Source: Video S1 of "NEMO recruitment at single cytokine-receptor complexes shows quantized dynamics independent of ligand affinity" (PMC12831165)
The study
The authors treat human cells with recombinant IL-1β from several mammalian species, whose predicted affinities for the human receptor differ, and use imaging and models to study receptor signalling.

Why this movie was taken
It is part of the long time-lapse imaging of single-cell responses to IL-1β. The cells, probably U2OS, express EGFP-NEMO from the endogenous locus. NEMO belongs to the IKK complex; the authors count EGFP-NEMO spots as a readout of cytokine receptor complexes. One greyscale EGFP panel, 60× objective. Z-stacks of eight planes 0.5 µm apart were taken every 3 min; how they are displayed is not stated. The IL-1β species and dose in this file, and the exact time of addition relative to 0 min, are not stated. No scale bar is visible in the supplied frames.

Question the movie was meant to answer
Does the distribution of EGFP-NEMO change in cells given IL-1β, and if so when, where and for how long?

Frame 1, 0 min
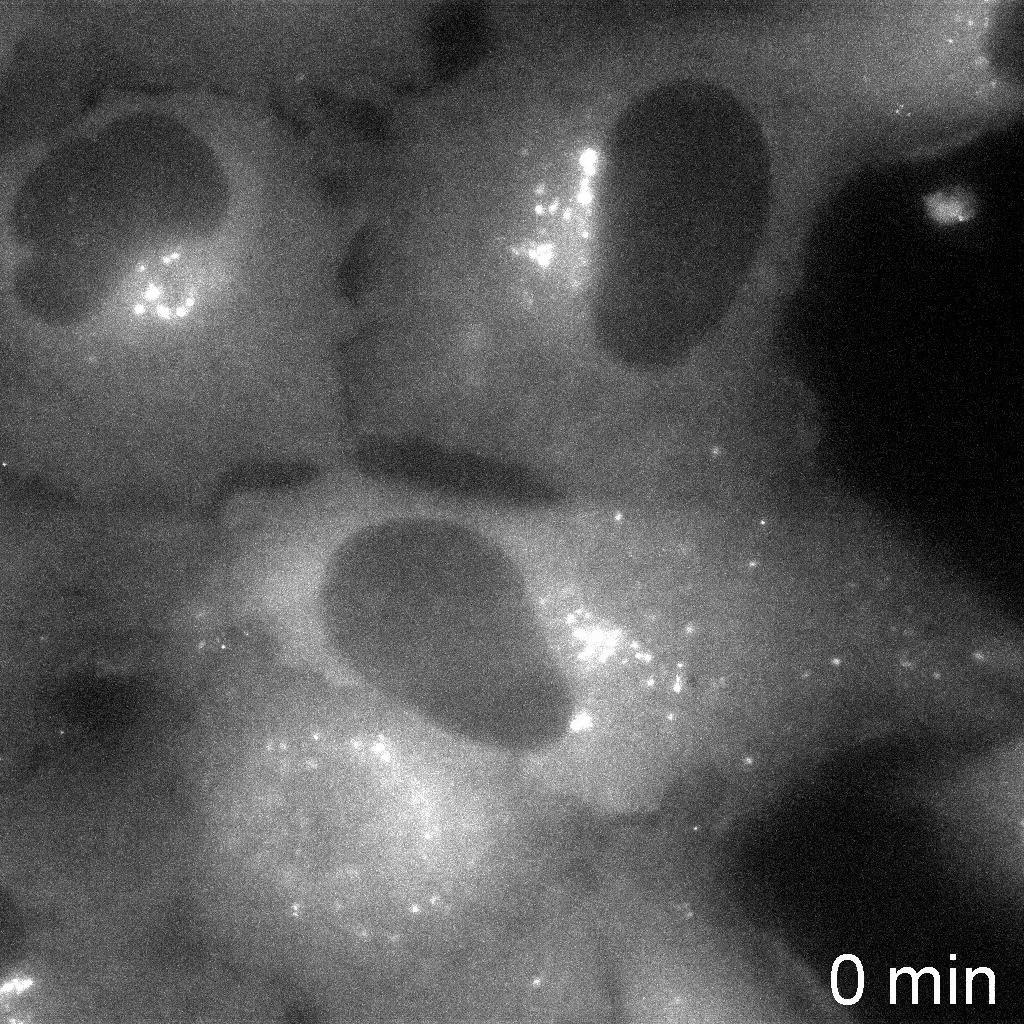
These are human epithelial-like tumour cells, probably U2OS, in which NEMO, the regulatory subunit of the IKK complex, carries EGFP at its own locus, so the signal follows protein at roughly native levels. From other work, IL-1β bound to IL-1R1 and its co-receptor IL-1RAcP recruits MyD88, IRAKs and TRAF6, which build K63-linked and linear ubiquitin chains. NEMO binds those chains, concentrating many IKK complexes at one receptor assembly, where IKK is activated and goes on to trigger IκB degradation and free NF-κB. A diffraction-limited NEMO spot can therefore report an active receptor complex, and the experiment asks when such spots form and how long they last.

Here the cells look largely unstimulated: most NEMO is spread through the cytosol and little is in the nuclei, which stand out as dark ovals. The brightest signal is in irregular clusters beside the nuclei, with a few scattered dots farther out in the lower central cell. The clusters' juxtanuclear position and uneven sizes suggest lysosomes or late endosomes, perhaps autofluorescent, rather than new receptor complexes, though one channel cannot prove this. The peripheral dots could be vesicles or a few early complexes, since the time of IL-1β addition is unknown. Any response must be judged against this background.

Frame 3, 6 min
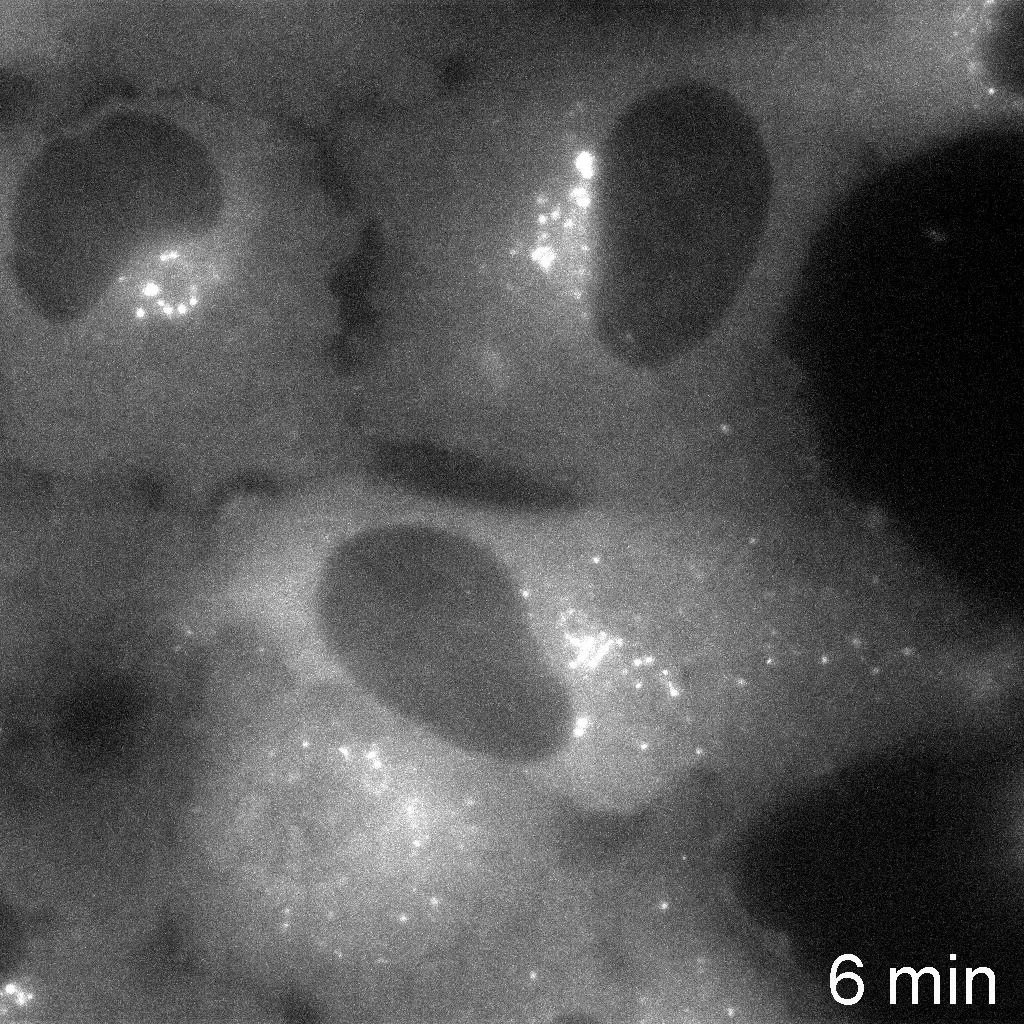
The NEMO pool has not visibly responded yet. Most of it remains spread through the cytosol, the nuclei stay dark, and no cell gains a wave of new spots. In earlier work with U2OS cells carrying EGFP-NEMO at its own locus, a non-saturating dose of IL-1 made spot numbers peak by about 20 min (PMC12334592), so this is consistent with cytokine that has not been added, has only just arrived, or binds too weakly to assemble many complexes.

The juxtanuclear clusters keep their overall arrangement, including the ring of dots in the indentation of one nucleus, with only small shifts among members. That persistence supports long-lived organelles, probably lysosomes or late endosomes, over newly built receptor complexes. The sparse dots in the lower central cell's extension are about as numerous as before but change position between 3-min frames, so individual ones cannot be followed reliably. They fit vesicles moving through the cytoplasm, though turnover of a few NEMO assemblies remains possible.

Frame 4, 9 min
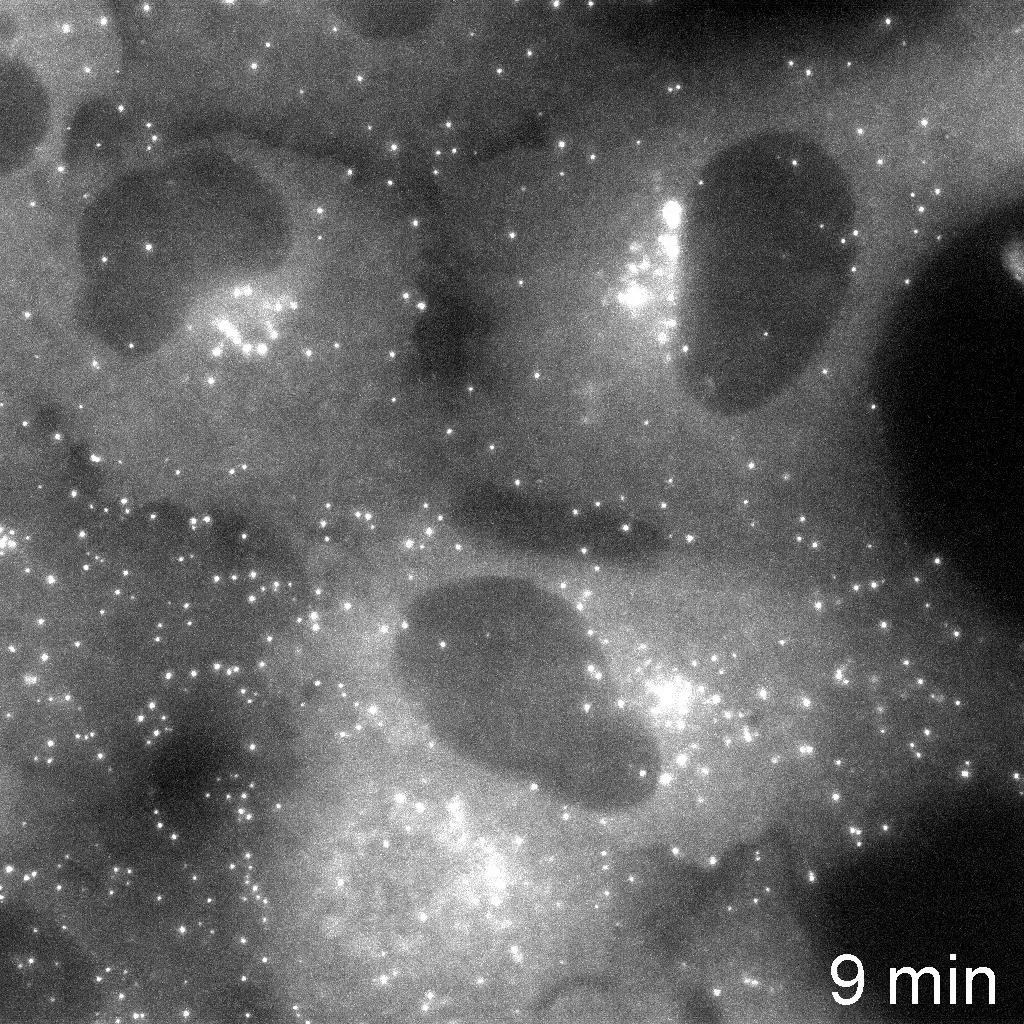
The cells have now begun to respond: within one 3-min interval NEMO gathers into dozens of sharp, diffraction-limited spots in nearly every cell. This is probably IL-1β receptors assembling ubiquitin scaffolds that capture NEMO from the cytosol. Such an onset needs only protein recruitment and chain building, so it is too quick to depend on new gene expression. The whole field also shifts, perhaps because cytokine was added just before; a focus change could reveal some spots, but the nuclear outlines stay sharp and the cell-free areas remain almost empty of spots.

The spots are scattered across the cells, including over nuclei, as expected for complexes on the plasma membrane above or below them if planes are projected. Cells at the lower left carry many more than the upper two, perhaps reflecting receptor number or thin, flat cell regions. The cytosolic pool is not obviously depleted, so spots probably hold a minority of NEMO. The juxtanuclear clusters, including the ring, persist through this onset, supporting their separate, pre-existing origin.

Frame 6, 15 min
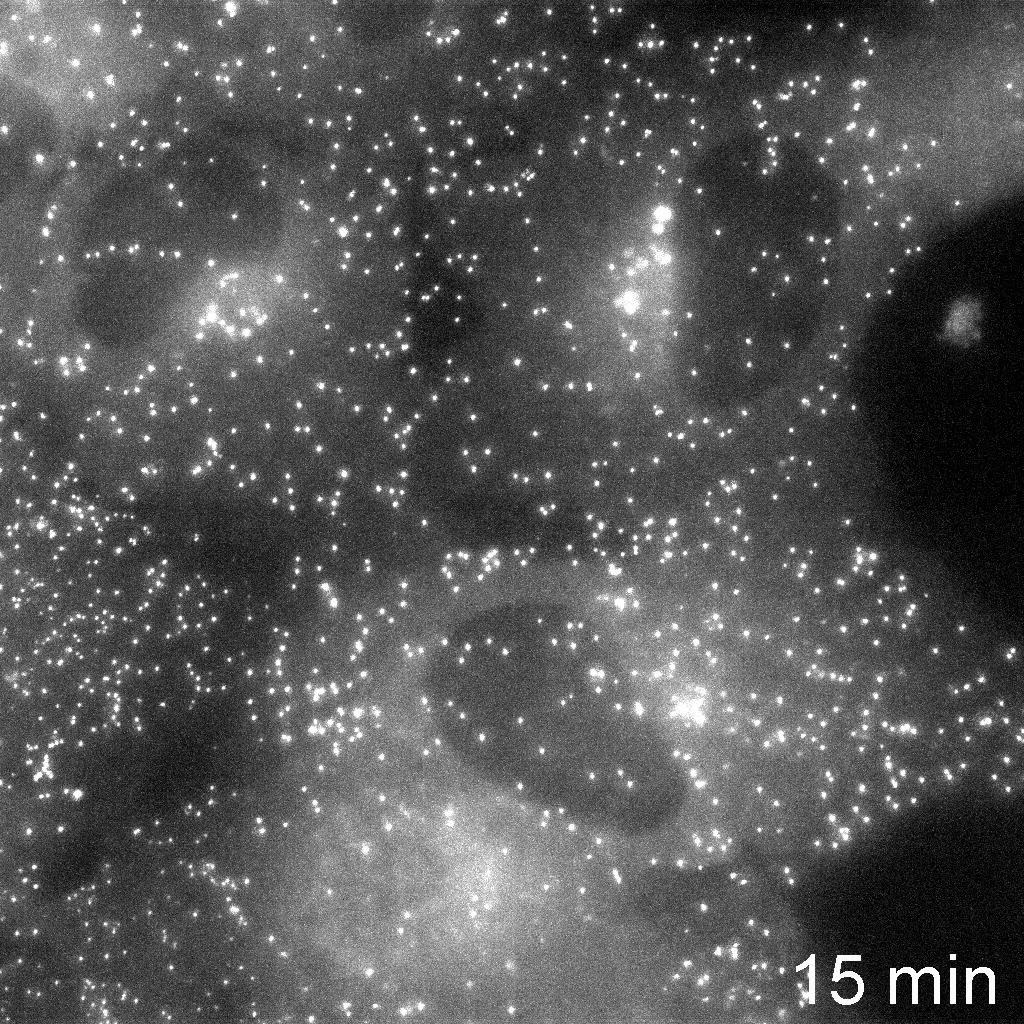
The cells are recruiting NEMO en masse: the field holds about 500 sharp spots at 9 min, about 1,000 by 12 min and nearly 1,200 by 15 min, pre-existing dots included, so assembly is fastest at first and then slows. The spots also brighten, so each one gathers more NEMO as well. The upper two cells, sparse at 9 min, now carry many spots, so part of their earlier difference was probably delay rather than inability to respond. The sustained gain makes a one-off focus change an unlikely explanation.

The diffuse cytosolic signal meanwhile dims. The field as a whole, nuclei included, had brightened at 9 min, probably from a focus change, so the fairer comparison is with 6 min: the cytosol of the two upper cells and the lower central cell is now roughly 10 to 25% lower, while the thick body at the lower centre is unchanged. The spots therefore probably draw on a modest share of soluble NEMO, as expected if each ubiquitin scaffold binds many IKK complexes, although bleaching and focus also contribute.

Many spots lie over nuclei and near cell edges, fitting surface receptors. Some form short rows or tight groups, perhaps from membrane folds, cytoskeletal confinement or early endocytic gathering. The juxtanuclear clusters persist, somewhat rearranged.

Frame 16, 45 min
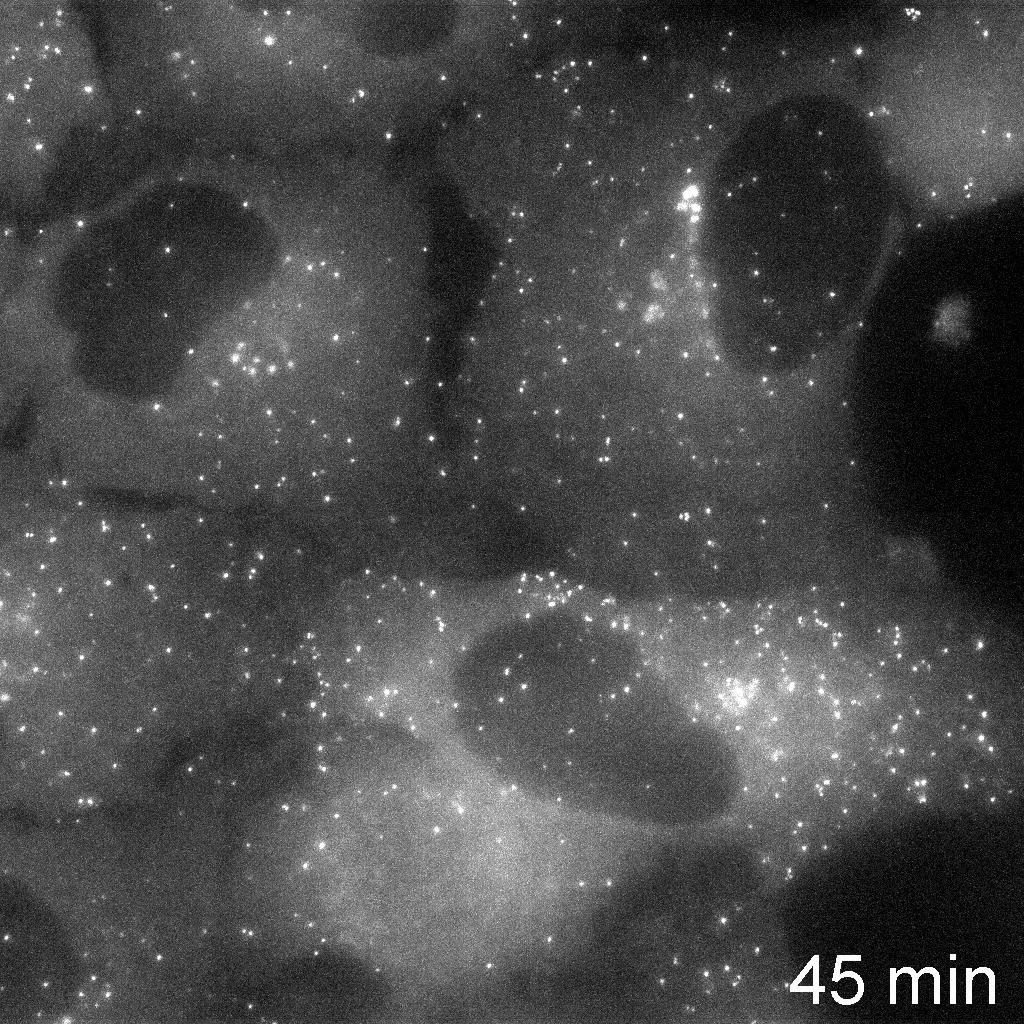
The cells are now dismantling their NEMO assemblies faster than they build new ones. Spot number holds near 1,200 from 15 to about 27 min, begins to fall at 30 min and is down to about 650, just over half, by 45 min, with the survivors about a quarter fainter. The lower left region falls early, to little more than a third of its peak, while the lower central cell still keeps about 70% of its own, so cells differ in how long they hold complexes.

The cytosolic signal recovers little as spots vanish: it rises by about a tenth around the lower central nucleus but hardly at all in the upper right cell. Some NEMO is probably returning to the soluble pool, with bleaching hiding part of it. The nuclei stand out again partly because they come back into focus.

The upper left cell also changes shape. Between 15 and 18 min the thin cytoplasm along its outer margin disappears and its nucleus blurs, leaving a compact body with spots gathered along its flanks, and the gap refills over the next 20 to 30 min. This is probably a sudden retraction followed by respreading.

Likely causes of the decline are receptor internalisation, IRAK1 loss and deubiquitinases trimming the chains; newly made A20 could contribute late, but none is visible here. The juxtanuclear ring outlasts the wave, while some members of the upper right cluster dim.

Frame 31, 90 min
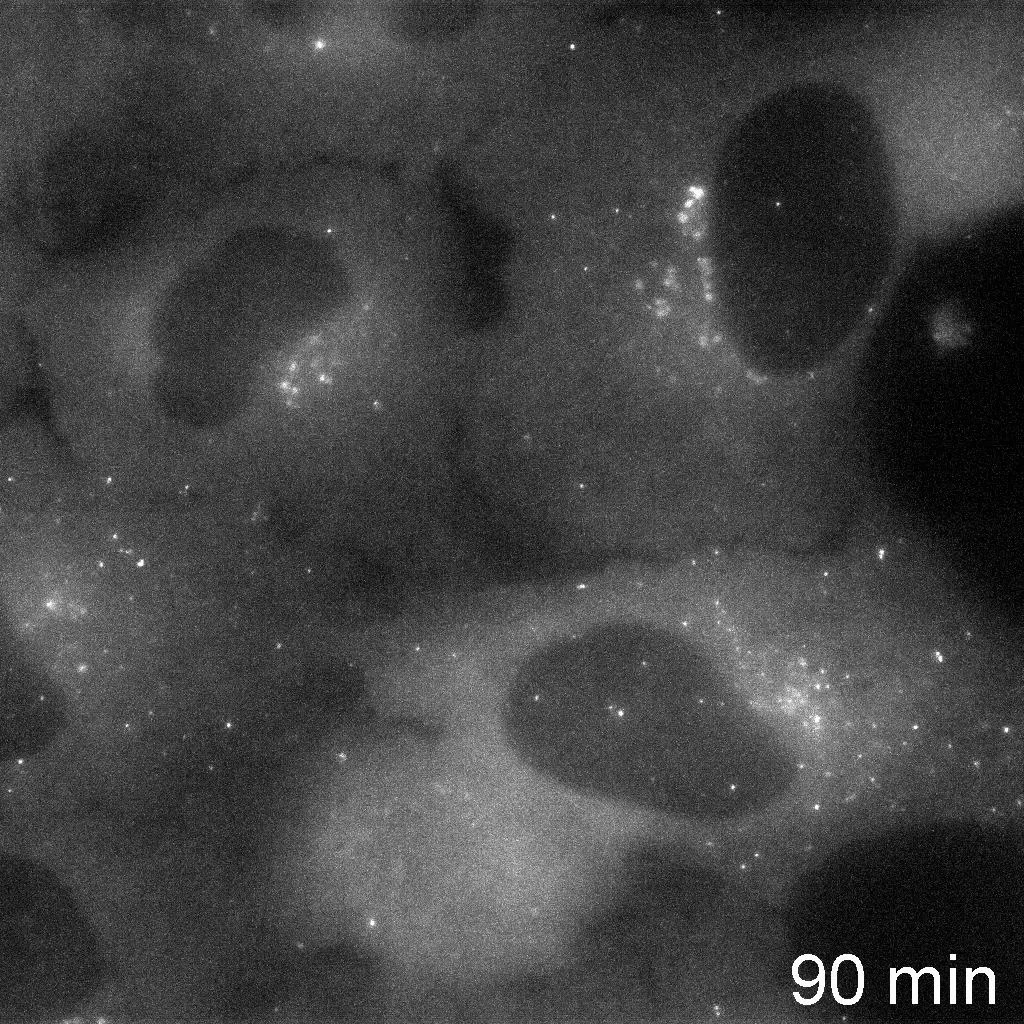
The cells have nearly finished clearing their NEMO assemblies. From about 650 at 45 min the spots fall steadily, to about 490 at 60 min, 310 at 75 min and 200 at 90 min, a count that includes the juxtanuclear dots. Those that remain are also fainter, only partly through bleaching, so the assemblies probably shrink before they disappear. The lower central cell again clears late: it still has about half its peak number at 66 min, then loses many of these by 90 min, with faint dots remaining beside its nucleus.

Loss now clearly exceeds new assembly, although the frames cannot show how much assembly continues. Receptor loss, IRAK1 depletion and deubiquitinases cutting the chains could explain this, as could exhausted ligand. In other cells newly made A20 accumulates on this timescale, so transcriptional feedback is now more plausible, though not visible here.

NEMO stays cytosolic with dark nuclei, approaching its starting distribution. The juxtanuclear clusters remain as the spots vanish, further supporting their identity as long-lived organelles. The upper left cell's outer margin again vanishes within 3 min, at 63 min, and refills gradually by 90 min while its nucleus shifts. This looks like a second retraction and respreading, ordinary motility unrelated to the timing of the NEMO wave.

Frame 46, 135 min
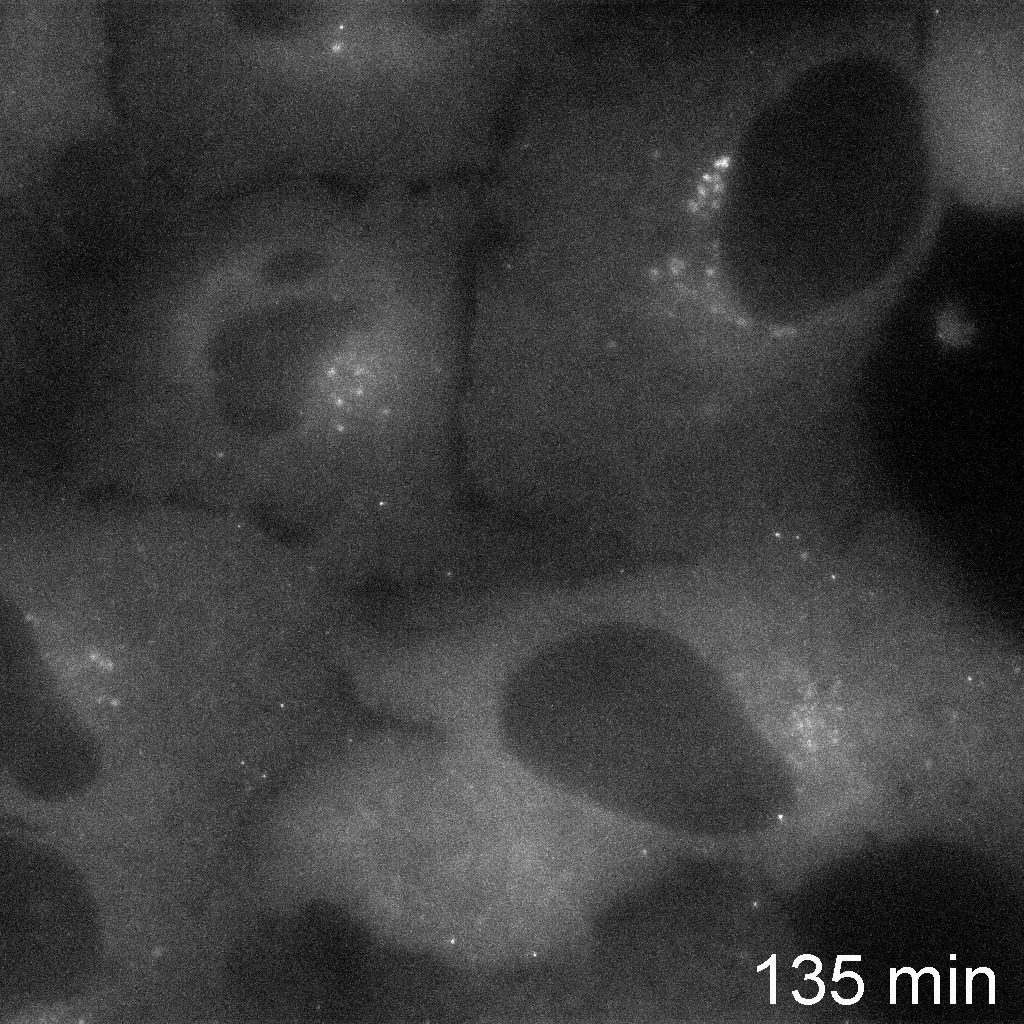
The cells have now cleared almost all their NEMO assemblies, and no second wave follows. Scattered spots persist through about 105 min, become fewer by 114 min and are down to a few isolated ones by 135 min. The lower central cell, the slowest to clear, loses the spots over its nucleus and most of those in its outer cytoplasm. The few late spots turn up in changing places, so they could be moving remnants or rare new complexes.

NEMO stays cytosolic, so the pool is again dispersed. Yet whether these cells could respond again is untested: lost receptors, depleted IRAK1, A20 or exhausted ligand could each explain the silence.

The upper cells' juxtanuclear clusters persist as their nuclei shift, consistent with lysosomes or late endosomes. The lower central cluster dims, perhaps because part of it was internalised complexes or late NEMO assemblies, although the whole field is also slowly bleaching. The upper left cell loses its outer margin twice more, at 93 and 123 min, each time within 3 min, and refills it gradually, completely after the first and only partly by 135 min. Its nucleus looks indented and partly divided at 102 and 135 min, during these recoveries, so the lobed outline probably comes from cell reshaping, perhaps with a changed focal plane.

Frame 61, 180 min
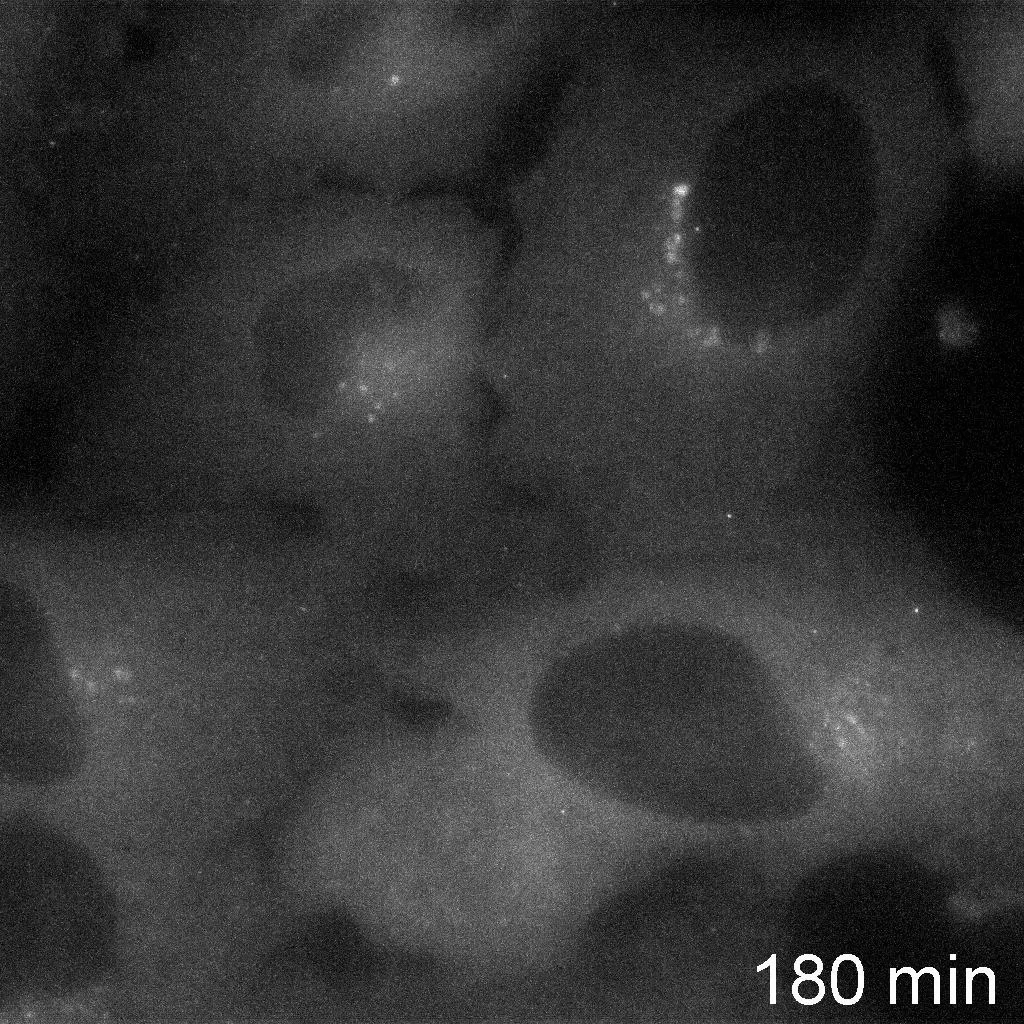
The cells stay quiet: they build no second wave of NEMO assemblies, and the soluble pool remains cytosolic with dark nuclei. Only a few isolated spots appear at any time, in changing places, and little further clearance is visible after 135 min. If ligand is still present, the cells are probably desensitised through receptor loss, IRAK1 depletion or A20; if it is exhausted, the same silence would follow.

The juxtanuclear clusters outlast the response by more than an hour. In the upper right cell the dots draw into a line along the nuclear edge as the nucleus moves and rounds, as expected of organelles held near it. The lower central cluster also persists, faint, which weakens my suggestion that it was largely clearing complexes.

The upper left nucleus is a single lobed body again by 144 min, so its divided look was temporary. At 177 min that cell's outer cytoplasm disappears within a single 3-min interval, to almost the level of cell-free ground, and the closed seam with its outer neighbours opens into a wide gap. Its nucleus blurs while nuclei elsewhere and the seam on its far side stay sharp. This is probably its largest retraction so far, pulling the cell into a thicker shape, rather than NEMO loss or a focus change of the whole field.

